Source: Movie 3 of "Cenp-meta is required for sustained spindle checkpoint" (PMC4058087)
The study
The authors film dividing neuroblasts in living third-instar Drosophila larval brains. They ask what Cenp-meta, the proposed fly homolog of vertebrate Cenp-E, does in mitosis and in the spindle assembly checkpoint, which delays anaphase when kinetochores are not properly attached to microtubules.

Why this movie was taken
It is part of a set measuring mitotic timing in wild type, cenp-meta mutant and cenp-meta mad2 double mutant cells. This one should be the double mutant, lacking both Cenp-meta and the checkpoint protein Mad2. RFP-Spc25 marks kinetochores (single panel, shown in grey). The paper scores nuclear envelope breakdown (NEB) as first visible kinetochore signal and anaphase onset as the start of sister kinetochore separation. Spinning-disk maximum projections of seven 1 µm steps, about 20 s apart, at 21°C. The printed clock runs from -0.99 to 9.24 min; zero is probably NEB, but this is not stated. No scale bar is visible in the frames seen.

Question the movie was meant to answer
How long does this cell take from NEB to anaphase onset, and how do its kinetochores behave?

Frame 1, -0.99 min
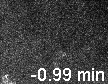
The larval neuroblast is a neural stem cell that divides repeatedly, and each division depends on kinetochores coupling chromosomes to spindle microtubules. Spc25 belongs to the Ndc80 complex, the kinetochore's main microtubule-binding arm, so RFP-Spc25 should show when kinetochores assemble, where the spindle moves them and when sisters part. Normally, unattached kinetochores use Mad2 to help restrain the anaphase-promoting complex, preserving cohesion and cyclin B until attachments form. Cenp-meta, a kinesin-like kinetochore protein, is known to help chromosomes align. This cell probably lacks both proteins, so the film asks whether anaphase waits for attachment and alignment when the checkpoint cannot signal. A short interval from NEB, with chromosomes still scattered, would suggest that any delay in the cenp-meta single mutant depends on Mad2.

For now the cell appears not to have assembled Spc25-rich kinetochores: no clear set of paired dots stands out from the noise, which fits late prophase with an intact envelope, if clock zero is NEB. The envelope itself is unlabelled. A couple of weak patches below the middle of the field could be early Spc25 loading, neighbouring-cell signal or noise. The brighter cluster at the field's edge probably belongs to another cell, possibly already in mitosis.

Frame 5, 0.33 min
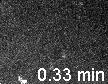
The neighbouring cell at the field's edge, not the subject, gives the clearest event here: it very probably enters anaphase. Its Spc25 cluster divides into two groups by -0.33 min, and by 0.00 min, 20 s later, these lie at least twice as far apart, as expected when separase cuts cohesin and sister kinetochores are pulled to opposite poles. At 0.33 min only one compact set is still in view, probably because the other has passed beyond the frame edge. This supports the earlier guess that the cell was in mitosis. Its NEB was not filmed, so it says nothing about NEB-to-anaphase time.

The subject cell has reached clock zero with only weak Spc25 signal. Two faint patches stand out slightly at 0.00 and 0.33 min, near where patches flickered earlier, so they are probably kinetochores starting to load Spc25 rather than pure noise, but no steady rise is established. In fly embryos the Ndc80 complex loads only after NEB (PMC3352094), so zero remains plausible as NEB; these frames alone do not prove it.

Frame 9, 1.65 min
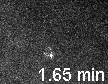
The subject neuroblast now appears to be in prometaphase, with enough Spc25 on its kinetochores to resolve several of them. One spot at 0.99 min becomes a small bright patch at 1.32 min and then, by 1.65 min, a loose cluster of about half a dozen dots beside a brighter clump. Fly cells have eight chromosomes and so sixteen sister kinetochores; the clump probably contains several overlapping ones. The dots form no plate, as expected if microtubules are only beginning to capture chromosomes, so this scatter alone does not show a Cenp-meta defect.

Ndc80-complex loading probably drives the rise, since the cell's Spc25 signal climbs through 0.66, 0.99 and 1.32 min before roughly doubling at 1.65 min. The neighbour's remaining sister set halves at 0.66 min and is gone at 0.99 min, faster than normal kinetochore disassembly, so it probably left the imaged depth. The subject's signal does not jump at that moment, so a tissue shift is not needed to explain its appearance. Weak spots were already present by 0.66 min, which leaves NEB uncertain by roughly a minute but compatible with clock zero. No sister separation is resolved yet.

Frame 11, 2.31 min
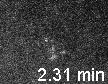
The neuroblast's kinetochores spread well beyond the compact cluster, so it still appears to be in prometaphase, with individual chromosomes probably being caught and moved by different microtubules. At 1.98 min a bright, bent bar of Spc25 lies about a cluster-width away from the main group. By 2.31 min there is no such bar, but one small spot lies on the same flank, most of a cluster-width from where the bar was, and another lies beyond the opposite flank, while the group itself has become two dim, blurred patches.

The bar could be a few kinetochores in a row, or one pair smeared by moving while the stack was recorded. At 20 s intervals its identity with the later spot is only a guess. The outlying spots could be unaligned chromosomes, as expected without Cenp-meta, but early capture can also pull chromosomes poleward in normal cells. The cell's total Spc25 signal is no lower than at 1.98 min, so the group probably looks dim mainly because its kinetochores have spread out, although focus may add blur. The two patches are not convincing sister sets, so anaphase cannot be called.

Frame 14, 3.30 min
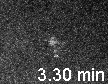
The neuroblast still appears to be in prometaphase, with its chromosomes unevenly placed on the spindle. At 2.64 min its kinetochores sharpen again into spots strung across several cluster-widths: two on one flank, a few along the middle and a bright one at the far end. This supports real scatter, rather than the focus change alone suspected at 2.31 min. By 2.97 and 3.30 min, most Spc25 signal lies in one broad, hazy group, while a compact spot stays apart at the opposite end, joined by a fainter one between them.

Microtubule capture may be gathering most chromosomes while one or two remain unaligned, as expected without Cenp-meta, though normal prometaphase can look similar. The side spot seen through 2.97 min is gone by 3.30 min; it may have joined the group or left the imaged depth. The two ends are very unequal, and no pairs visibly split, so this is not convincing anaphase. Anaphase onset remains unscored 3.3 min after clock zero.

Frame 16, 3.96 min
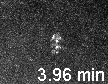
The neuroblast's chromosomes are now spread more evenly along the array, so it is either late in prometaphase or just at the point of separating sisters. At 3.63 min the hazy main group resolves into distinct kinetochores, with fainter ones leading toward the formerly isolated spot. By 3.96 min several bright kinetochores fill that gap, and the far end holds at least two. Chromosomes moving along microtubules could produce this, but better focus may also reveal kinetochores that were already there, so the earlier impression of one or two stragglers is weakened.

The kinetochores now fall loosely into two groups, which could be sisters starting to part. However, the array keeps about the same overall length, and spots still lie between its ends. Some neighbours sit side by side across it, so it could instead be a ragged plate seen edge-on. Steady widening between two comparable groups would identify anaphase; about 4 min after clock zero, onset is still not secure.

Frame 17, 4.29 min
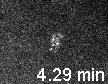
The neuroblast's chromosomes now look more like a ragged metaphase plate seen edge-on than two sister sets leaving along the array's length. The end-to-end groups suspected at 3.96 min have not moved apart: the gap between them has filled, and the array is no longer than before. Instead, its kinetochores fall loosely into two uneven rows running side by side, with two bright spots trailing off one end of one row and a fainter patch near the end of the other.

Side-by-side rows are what sister kinetochores pulled toward opposite poles would give, so most chromosomes may now be bi-oriented, with the spindle axis running across the array. If so, anaphase should appear as the rows moving apart sideways. The spacing is not clearly wider than at 3.96 min, so it could reflect tension across still-joined sisters or the first moment of separation. The trailing spots may be poorly aligned chromosomes, as expected without Cenp-meta, but some of the rearrangement could be rotation or focus. Onset remains unscored.

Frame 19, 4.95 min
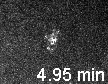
The neuroblast still has no two clean sister sets, so its chromosomes most likely remain in an unsettled prometaphase or metaphase, although early, uneven anaphase is possible. The two side-by-side rows do not draw apart as anaphase predicted. They blur together at 4.62 min, and by 4.95 min most Spc25 signal sits in a bright central clump, which weakens my case for a bi-oriented plate at 4.29 min.

Kinetochores also lie outside that clump. One on the flank is bright at 4.62 min and still there, dimmer, at 4.95 min, so it is probably real. Two more sit side by side beyond a gap at one end, perhaps one chromosome's sister pair or two separate chromosomes, and another lies at the opposite end. Poor congression without Cenp-meta would explain such outliers, but a few sisters leaving early would look similar. The array is slightly longer, yet focus and brightness vary too much for that to mark onset.

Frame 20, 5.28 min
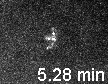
The neuroblast's kinetochores have rearranged again without parting into two sets, so the cell is probably still in an unsettled prometaphase or metaphase, now 5.3 min after clock zero. The bright central clump at 4.95 min opens by 5.28 min into a curved chain of Spc25 spots along one side, with two short arms reaching toward the same flank. The middle arm ends near the earlier flank kinetochore, which has probably persisted, and the bright spot at one end also stays put, while its former partner is replaced by a faint trail leading back to the chain.

The two bright spots in the middle arm could be sister kinetochores stretched or starting to separate across the array, but no matching row forms opposite the chain. Chromosomes still being pulled unevenly without Cenp-meta would explain this pattern equally well. The array is hardly longer than at 4.95 min, which weakens its slight lengthening as a sign of anaphase. Onset remains unscored.

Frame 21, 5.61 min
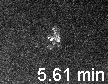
The neuroblast may be starting to separate its sister kinetochores, though bi-oriented sisters stretched under tension would look much the same. In place of the two bright spots of the middle arm at 5.28 min there are now two clumps on opposite flanks, spaced about 40% farther apart. The chain-side clump is elongated and the other contains at least two spots, so several chromosomes probably contribute, and the clumps need not be the same kinetochores. At one end, weaker spots also lie on both flanks, giving a partial second row opposite the chain that was missing before.

Spindle microtubules pulling sisters across the array would produce this arrangement. However, faint Spc25 signal still lies between the flanks, the other end remains a single trail, and similar rows at 4.29 min merged again. The whole array has also shifted sideways, so rotation or drift may contribute. If this is anaphase, the flanks should keep parting; 5.61 min is only a candidate onset.

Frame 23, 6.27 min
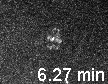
The neuroblast has not followed through on the candidate anaphase. Its flank clumps are hardly farther apart 40 s after 5.61 min, whereas the neighbour's sister sets at least doubled their separation within 20 s. That makes 5.61 min a weak onset call, though slow or uneven separation remains possible.

The kinetochores now fall into three tiers. At 5.94 min, several bright ones line up across the middle while fainter trails still join them to both ends. By 6.27 min the middle forms a short band of two clumps, set off by darker gaps from a faint arc at one end and a weak row at the other. Each tier has Spc25 on both flanks, as bi-oriented sisters pulled across the array would give. Equally, the spindle could run lengthwise, with a small plate between chromosomes stranded toward both poles, which would fit loss of Cenp-meta. The array's length is unchanged, so lengthwise anaphase is not supported either. Onset remains unscored.

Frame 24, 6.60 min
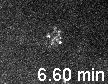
The neuroblast's kinetochores have dispersed from the middle band, which could be the start of uneven anaphase, but they still do not form two sister sets. The band's clumps have given way to two compact, bright Spc25 spots on opposite flanks. These brightest spots are about twice as far apart as the main clumps at 6.27 min, yet the band's weaker outer kinetochores already reached almost as far, so the full width has hardly grown.

Between them lies a slanted row of dimmer kinetochores, running roughly across the line joining the bright spots. This weakens the lengthwise-spindle idea from 6.27 min: a spindle joining the flanks would explain the row as a ragged plate, with the bright spots as chromosomes stranded near the poles, as expected without Cenp-meta. Alternatively, some sisters may have separated early while others lag. The weak row at one end has mostly faded or moved inward, perhaps partly through focus. Onset is still unscored; further parting and emptying of the middle would favour anaphase.

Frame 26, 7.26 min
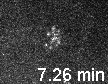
The neuroblast again fails to complete the separation suggested at 6.60 min, so uneven anaphase looks less likely and an unaligned, unsettled spindle more likely. The two flank kinetochore spots stay about the same distance apart through 6.93 and 7.26 min while dimming, one of them considerably. The middle does not empty: Spc25 gathers in a bright central clump at 6.93 min and still lies there as a short, broken row at 7.26 min.

Kinetochores also reappear at the end where the weak row had seemed to fade. A patch there at 6.93 min persists, and a sharp spot stands beside it by 7.26 min where signal had been faint. These may be chromosomes still moving on microtubules, as expected without Cenp-meta, or ones returning to focus, so the earlier fading was probably not a lasting move inward. Some dots could be single, already separated sisters, but pairing cannot be read. Onset remains unscored at 7.26 min. That need not mean a checkpoint is holding the cell: in other work wild-type fly neuroblasts take about 9.2 min from first visible Spc25 to anaphase, and mad1-null cells, whose checkpoint is also defective, keep normal timing (PMC5155540).

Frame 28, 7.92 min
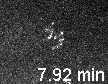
The neuroblast now probably enters anaphase, since its kinetochores finally part into two comparable sets with a largely cleared gap between them. At 7.59 min the central row is opening: a bright clump and a fainter patch stand apart on one side, while the rest form a ring-like group. By 7.92 min two uneven, roughly facing rows of sharp Spc25 spots have formed, and the whole array has widened across the gap, unlike the false starts at 5.61 and 6.60 min.

Cohesin cleavage would let microtubules pull sisters to opposite poles, with the spindle running obliquely across the array. One bright spot remains between the rows. It may be a lagging sister, plausible if chromosomes were still poorly aligned without Cenp-meta, but it could simply be trailing normally.

Onset is best placed at 7.59-7.92 min, or about 6.5-7 min after the first clear kinetochores. Continued parting would confirm this; rearrangement or focus could still mislead.

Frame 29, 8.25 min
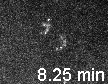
The neuroblast is now clearly in anaphase: its two sister kinetochore sets sit nearly twice as far apart as at 7.92 min, with no obvious Spc25 left between them. Both sets move outward in opposite directions, which drift or rotation alone would not produce. This supports onset at 7.59-7.92 min, after minutes of rearrangement that never led to lasting separation.

Once cohesin is cut, shortening kinetochore fibres probably pull the sisters poleward, perhaps helped by spindle elongation; without labelled poles the two cannot be told apart. One set forms an arc bowed away from the gap, as expected if its outer chromosomes trail; it is also about a third dimmer than 20 s before while the other is not, so it may be sinking out of the imaged depth. The lone spot between the rows is gone, probably having joined a set, so it was not a lasting laggard, though equal segregation cannot be counted.

In other work, wild-type neuroblasts take about 9.2 min from first visible Spc25 to anaphase (PMC5155540), mad2-null flies are viable (PMC4660220), and mad2 papillar cells of the fly hindgut reach anaphase in about 14 rather than 17 min (PMC4898934). The 7.6-7.9 min from clock zero here, or 6.5-7 min from first clear kinetochores, would fit a missing checkpoint with modestly faster timing.

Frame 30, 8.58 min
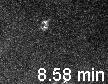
The neuroblast's anaphase is probably continuing, but only one sister set can now be followed. That set's kinetochores draw together from a straggling line into a compact, ring-like cluster, a little farther from the former midzone, as expected when kinetochore fibres shorten and gather sisters around a pole. The ring shape could mean the set is seen partly end-on, so the spindle may be tilted in depth.

The other set, a clear but dimming arc at 8.25 min, has no detectable Spc25 signal. Disassembly of its kinetochores alone within 20 s is unlikely, because both sets shared one cytoplasm until now and the sister set keeps its full signal. It more likely left the imaged depth through spindle tilt, elongation or a tissue shift; in the wild-type film of this study, too, one sister set fades within a minute of parting. Bright spots at the field's edge probably belong to another cell, since some have been there since about 6 min and lie much too far away to be the missing set.

Further separation and equal segregation therefore cannot be measured here, but the onset estimate of 7.59-7.92 min stands.

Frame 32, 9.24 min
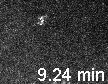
The neuroblast is probably in mid-to-late anaphase, about 1.3-1.7 min after onset, with its visible sister set still travelling toward its pole. The set moves by roughly half its own length over 40 s, apparently away from the former midzone. Without the second set, still undetected, tissue drift cannot be separated from kinetochore-fibre shortening or spindle elongation.

The ring does not last: by 8.91 min its kinetochores form an irregular cluster with one bright spot off an end, and by 9.24 min a narrow, zigzag row with only a faint trail there. The ring at 8.58 min was therefore more likely a passing view of a tilting set than lasting compaction at the pole. Spc25 remains on these kinetochores at close to its earlier level, so their disassembly is not yet evident.

The clock gives 7.6-7.9 min to anaphase if zero is NEB, or 6.5-7 min from first clear kinetochores. In the companion films the wild-type cell parts its sisters at about 8.6-8.9 min, where zero is the first visible Spc25, and the cenp-meta single mutant at about 9.6-9.9 min on a clock that starts with kinetochores already bright. The order fits a Mad2-dependent delay removed here, but one cell per genotype cannot establish it. Prolonged disorder with no lasting laggard seen fits poor congression without Cenp-meta.

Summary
Neuroblast kinetochores couple chromosomes to microtubules through the Ndc80 complex, whose subunit Spc25 is the marker here. Attachment and cohesin cleavage together let sisters part. In this cell, probably lacking Cenp-meta and Mad2, Spc25 is barely detectable until about 1 min, marks several kinetochores by 1.65 min and climbs until about 4 min. From about 2 to 7.3 min the chromosomes seem to stay in an unsettled prometaphase or metaphase. Kinetochores form an uneven group with an outlier (3.30 min), a branched chain (5.28 min) and a broad, scattered array (7.26 min), but no lasting plate, whereas the wild-type companion cell shows a compact plate of paired rows by about 5 min and keeps it until anaphase. Arrangements resembling sister separation at 4.29, 5.61 and 6.60 min do not progress. Two comparable sets open at 7.59-7.92 min and are nearly twice as far apart at 8.25 min, identifying anaphase. One set then dims and goes undetected, probably by leaving the imaged depth; the other apparently continues poleward to 9.24 min. Focus changes and tissue movement probably contribute to some rearrangements.

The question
The movie answers partly. Anaphase onset is best placed at 7.59-7.92 min and confirmed by wider separation at 8.25 min. If clock zero is NEB, the interval is about 7.6-7.9 min. The wild-type film supports that reading, since its zero coincides with the first visible Spc25. Counting from first clear kinetochores, at about 1 min, it is 6.5-7 min, but weaker spots precede them. Kinetochores remain scattered through 7.26 min, shortly before anaphase, consistent with poor congression without Cenp-meta. No lasting laggard is visible, but equal segregation cannot be checked. For comparison, the wild-type cell takes about 8.6-8.9 min (published mean 9.2 min, PMC5155540), and the single mutant parts its sisters at about 9.6-9.9 min on a clock that starts with kinetochores already bright. This order fits loss of a Mad2-dependent delay, but one cell per genotype cannot show what losing Mad2 changed.

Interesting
1. Kinetochores repeatedly adopt anaphase-like arrangements that collapse (4.29, 5.61, 6.60 min). Chromosomes may gain and lose bi-orientation, or the spindle may rotate. Confidence in rearrangement is moderate, in its cause low. Labelled centromeres and tubulin, filmed faster in 3D, would distinguish these.

2. Sisters separate into two comparable sets soon after disorder at 7.26 min. Without Mad2, cyclin B degradation may set the timing whatever the alignment, while most attachments are already good enough. Confidence is moderate for the sequence, low for the mechanism. Cyclin B-GFP imaging with chromosome counts in both daughters, across all genotypes, would test this.

3. One sister set disappears by 8.58 min while the other keeps its signal. A spindle tilted in depth is likelier than kinetochore loss in one set, and one wild-type set also fades soon after parting; displacement during asymmetric division could contribute. Confidence is moderate that the set left the imaged depth, low about why. Deeper stacks with pole and cortical polarity markers would tell.

